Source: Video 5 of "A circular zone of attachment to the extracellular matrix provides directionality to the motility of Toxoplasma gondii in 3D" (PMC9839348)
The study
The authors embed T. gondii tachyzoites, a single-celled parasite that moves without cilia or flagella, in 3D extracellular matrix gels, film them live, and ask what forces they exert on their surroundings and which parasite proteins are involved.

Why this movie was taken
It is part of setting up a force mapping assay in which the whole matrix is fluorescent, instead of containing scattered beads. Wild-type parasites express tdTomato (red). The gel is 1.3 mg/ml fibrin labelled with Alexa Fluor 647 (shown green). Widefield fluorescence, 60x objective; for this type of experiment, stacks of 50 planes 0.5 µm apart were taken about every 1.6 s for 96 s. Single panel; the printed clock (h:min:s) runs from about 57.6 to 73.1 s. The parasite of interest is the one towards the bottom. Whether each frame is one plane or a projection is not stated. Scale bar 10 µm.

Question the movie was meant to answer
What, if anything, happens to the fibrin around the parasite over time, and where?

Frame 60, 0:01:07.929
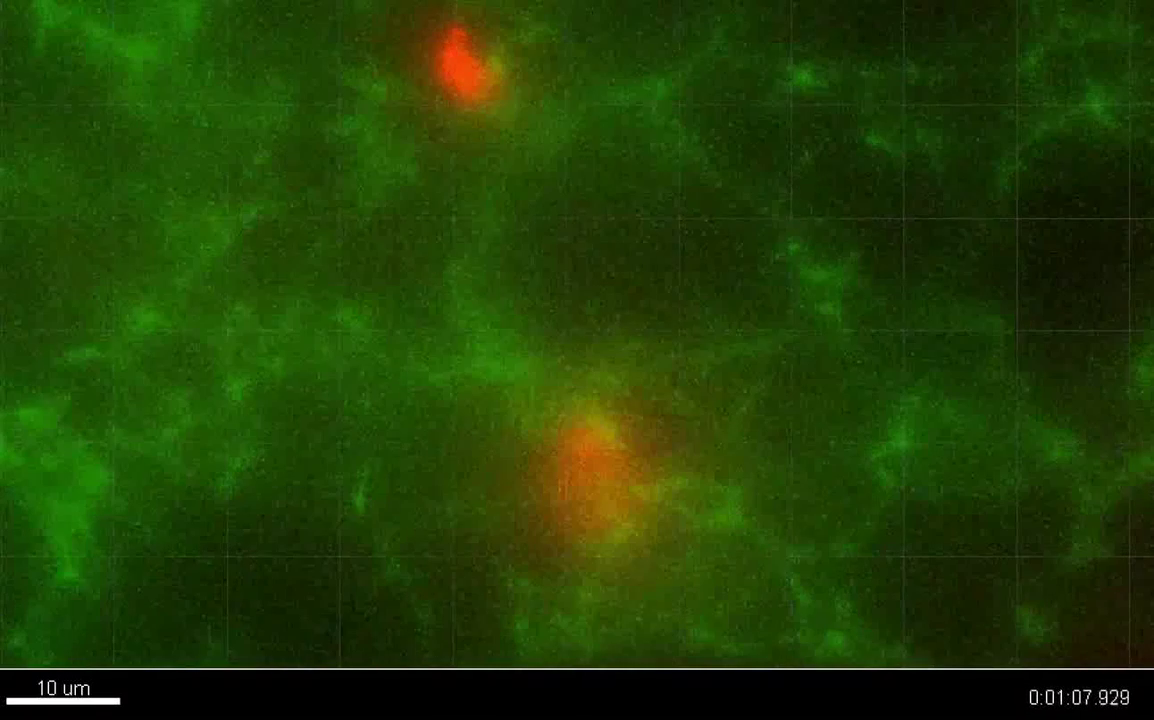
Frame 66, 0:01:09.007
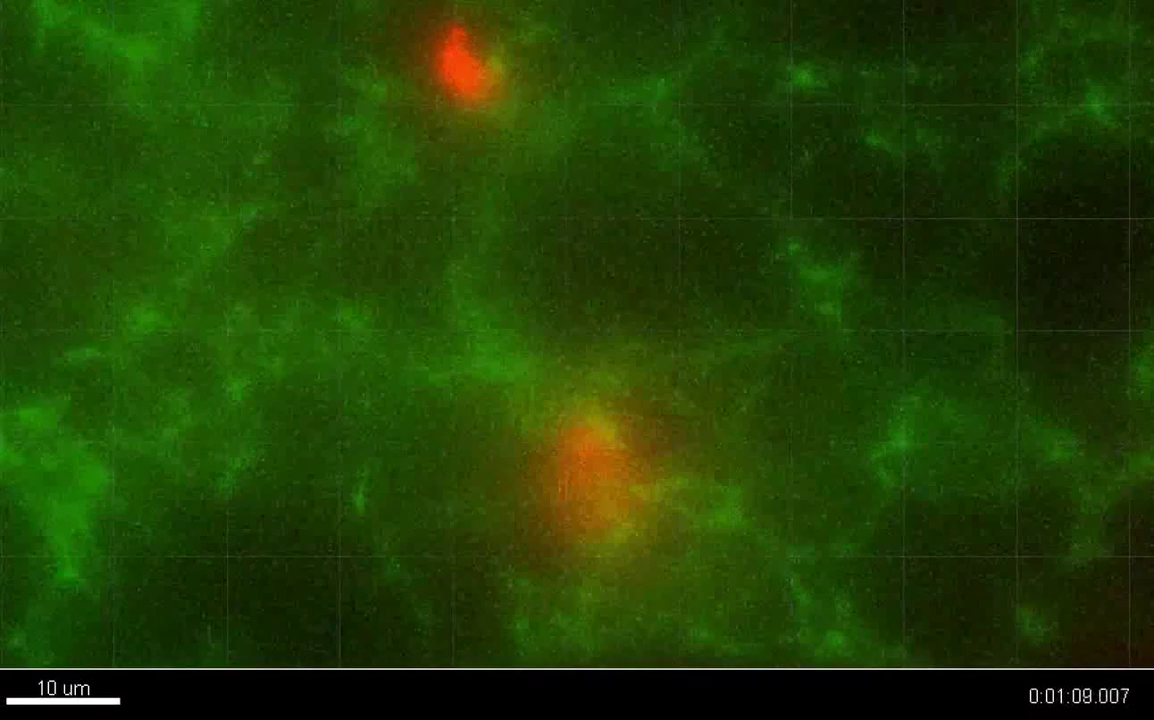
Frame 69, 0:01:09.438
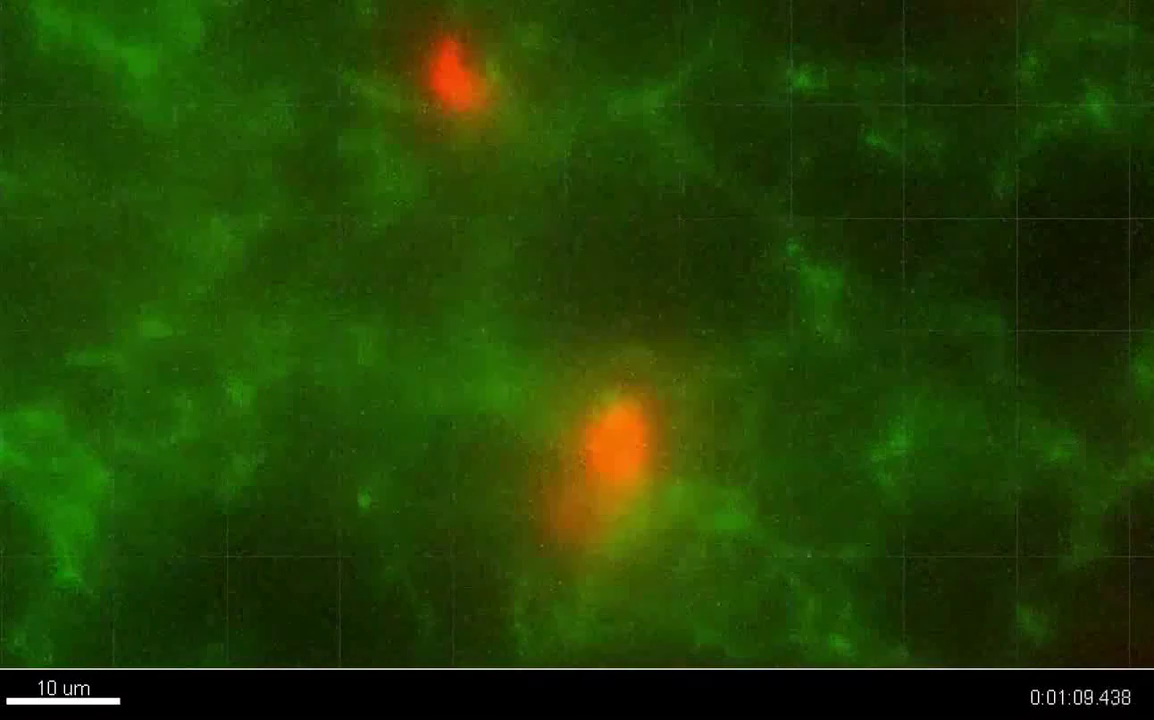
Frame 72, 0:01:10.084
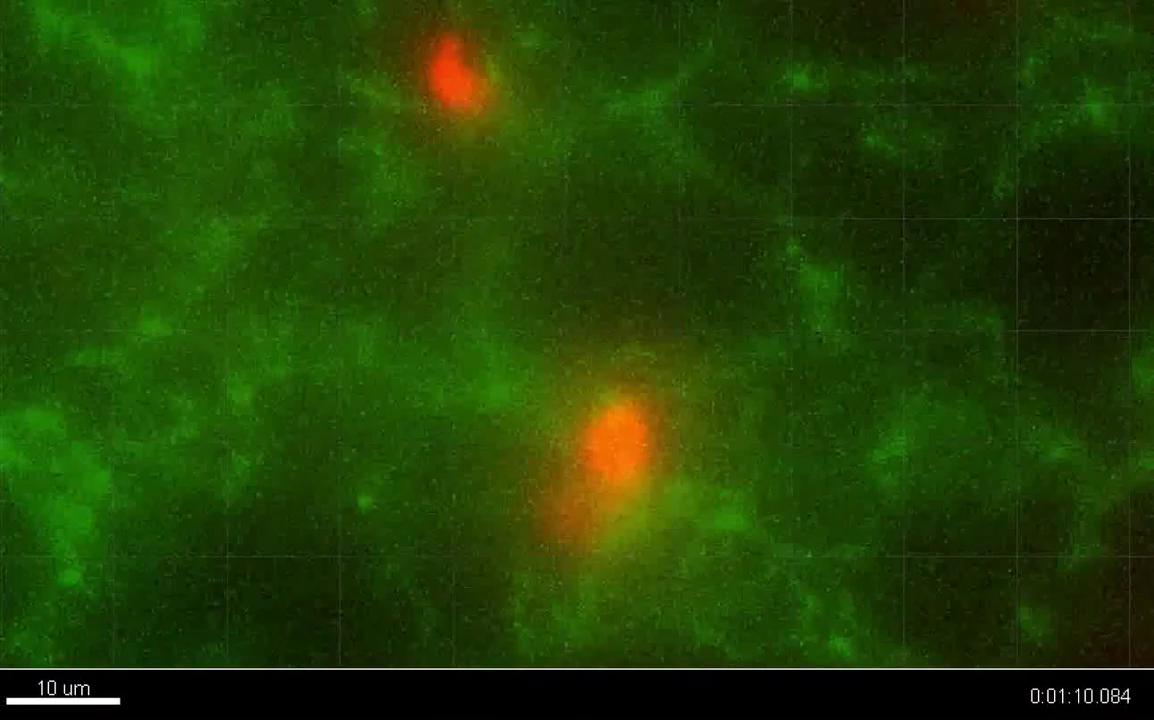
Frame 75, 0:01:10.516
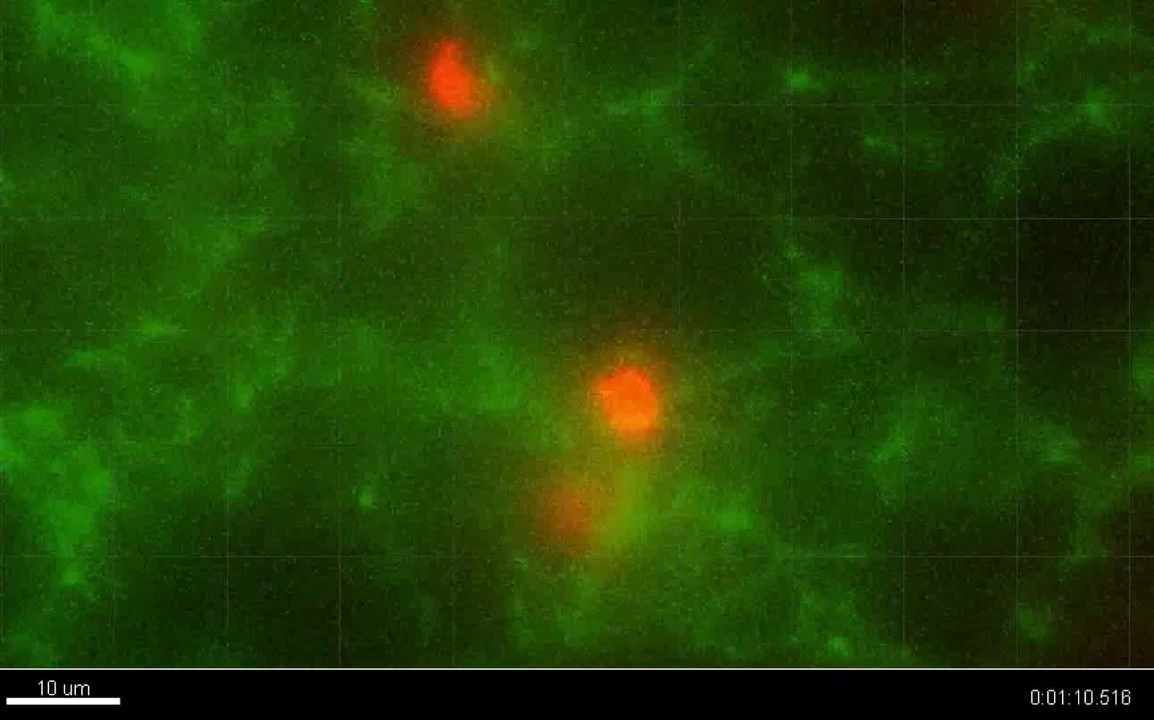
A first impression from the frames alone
A fibrin-rich contact appears to stay nearly fixed in the gel while the body slides past it, from front cap to rear half. Seen: at 67.9-69.0 s fibrin signal caps the end of the cell facing the dense tract. At 69.4-70.1 s mixed tdTomato/fibrin signal lies at the leading end of the bright oval. From 70.5 s the side nearer the dimmer source has the stronger mixed signal, and at 73.1 s the lower-left half is mixed while the opposite end is nearly pure tdTomato. By eye the mixed zone shifts only about 2-3 µm while the brightest tdTomato moves roughly 8-9 µm. Established: adhesins that grip a matrix should stay put in the gel while the cell moves forward over them. Inference: one gripping zone, perhaps a collar or ring around the body, could form at the front and be left toward the rear, making a localized inward pull more likely than one spread over the whole surface. Bright signal clipping, chroma compression and focus change could mimic the shift in overlap.

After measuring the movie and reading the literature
Parasite slides past a bright gel spot
In one parasite, a bright fibrin spot stays within about 3 µm while the cell passes it, but almost all of the sliding falls in one time step, and the spot could be the gripping ring the authors already describe or simply gel lying over or under the cell.

In one tachyzoite rising into focus in labelled fibrin, the first reader saw fibrin-rich signal pass from the front of the cell to its rear half, as if the cell slid through a fixed grip.

The tests that would show a grip did not succeed. The inward pull could not be centred on the patch: one fit drifted and a second barely beat shuffled vectors. A ring or matching narrowing cannot be tested in one blurred plane.

What is seen is part of the observation. The fibrin peak by the oval shifts 2.9 µm between 69.0 and 73.1 s while the tdTomato peak moves 6.3 µm. The green maximum goes from 0.98 to about 0.15 along the cell axis. It is not dye bleed: in the idle upper parasite green drops where red is strongest, and the paper's fibrin-only panel has a band at about the same place.

Several measurements speak against a clean passage. The window holds five real images, and clear sliding occurs in 1 of 4 steps. At 70.1 s both ends of the oval are equally green; after 71.4 s patch and cell both drift up, about as far as a relaxing tract. The cap at 67.9-69.0 s is the end of a strand present earlier and probably not the later patch, because a nearby tract moves the opposite way from the peak. The idle parasite has a green gradient nearly as large. The largest fibrin build-up lies about 8.5 µm from the patch. The reader's 8-9 µm needs the blurred start.

There is also a logical limit: fibrin is the gel, so any fibrin feature stays fixed in it, and a cell crossing above or below a strand looks the same. A strong pull does occur, about 0.7-0.9 µm median against 0.09 µm between quiet images, and partly releases, but it is not tied to this patch.

The inferred biology is already the paper's conclusion from other cells: a circular attachment zone, fixed in the matrix, passing from front to rear with pull into a constriction. By eye, Video 3 shows such a narrowing (1 of 1), Videos 7 and 8 show inward arrows (2 of 2), and the TgMIC2 knockout movie shows no comparable narrowing (1 of 1).

Verdict: a partly real shift in 1 of 1 cell, with the ring (about 45%) and passive overlap (about 50%) not separated. Nothing is new beyond the paper.

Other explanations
(a) Passive overlap in widefield, about 50%. For: any fibrin is by definition fixed in the gel, so a cell crossing above or below a strand gives the same shift; the idle parasite has a gradient nearly as large; the cap pre-exists. Against: a strong gel pull at the same moment, though not shown to centre on this patch.
(b) Different strands at different times, about 60% as a contributor (can hold with (a) or the ring): tract and peak move oppositely between 69.0 and 70.1 s; motion in z is possible and unmeasured. Against: from 71.4 to 73.1 s the patch moves with the relaxing gel like one piece of fibrin.
(c) Bleed-through, clipping or chroma compression, about 5%: checks and fibrin-only Figure 2C speak against it.
(d) Pull spread over the whole surface: not testable here; the paper's maps of other cells argue against it.

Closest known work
Nearest, opened: PMC9839348 (source). Same claim: a circular attachment zone fixed in the matrix that passes front to rear, with 3D displacement maps and TgMyoA and TgMIC2 knockouts. It differs only in not using the fibrin/tdTomato overlap of Video 5; that one unquantified case is all that is left, and it is not new biology. As cited there (not opened): Tosetti 2019 and Pavlou 2020, a 2D tachyzoite adhesion site fixed to the substrate while the cell slides over it; stationary annular constrictions in ookinetes.
PMC6893294 (opened, passages read): ring-like junction and F-actin ring during host cell invasion, with body and nucleus narrowing; a host membrane rather than a gel.
PMC12884444 (not opened, search opening only): sporozoite traction force modulated by an adhesin; a different organism.

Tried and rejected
Locating the centre of pull: a first fit gave (551-579, 507-579) at 70.1-72.7 s but moved to (491,448) at 73.1 s; a second estimator fell outside the field and barely beat shuffled vectors (mean cosine 0.85 against 0.78). Dropped; it supports neither reading. Tracking the cap: window sizes gave incompatible paths. A first script failed because a library was missing.

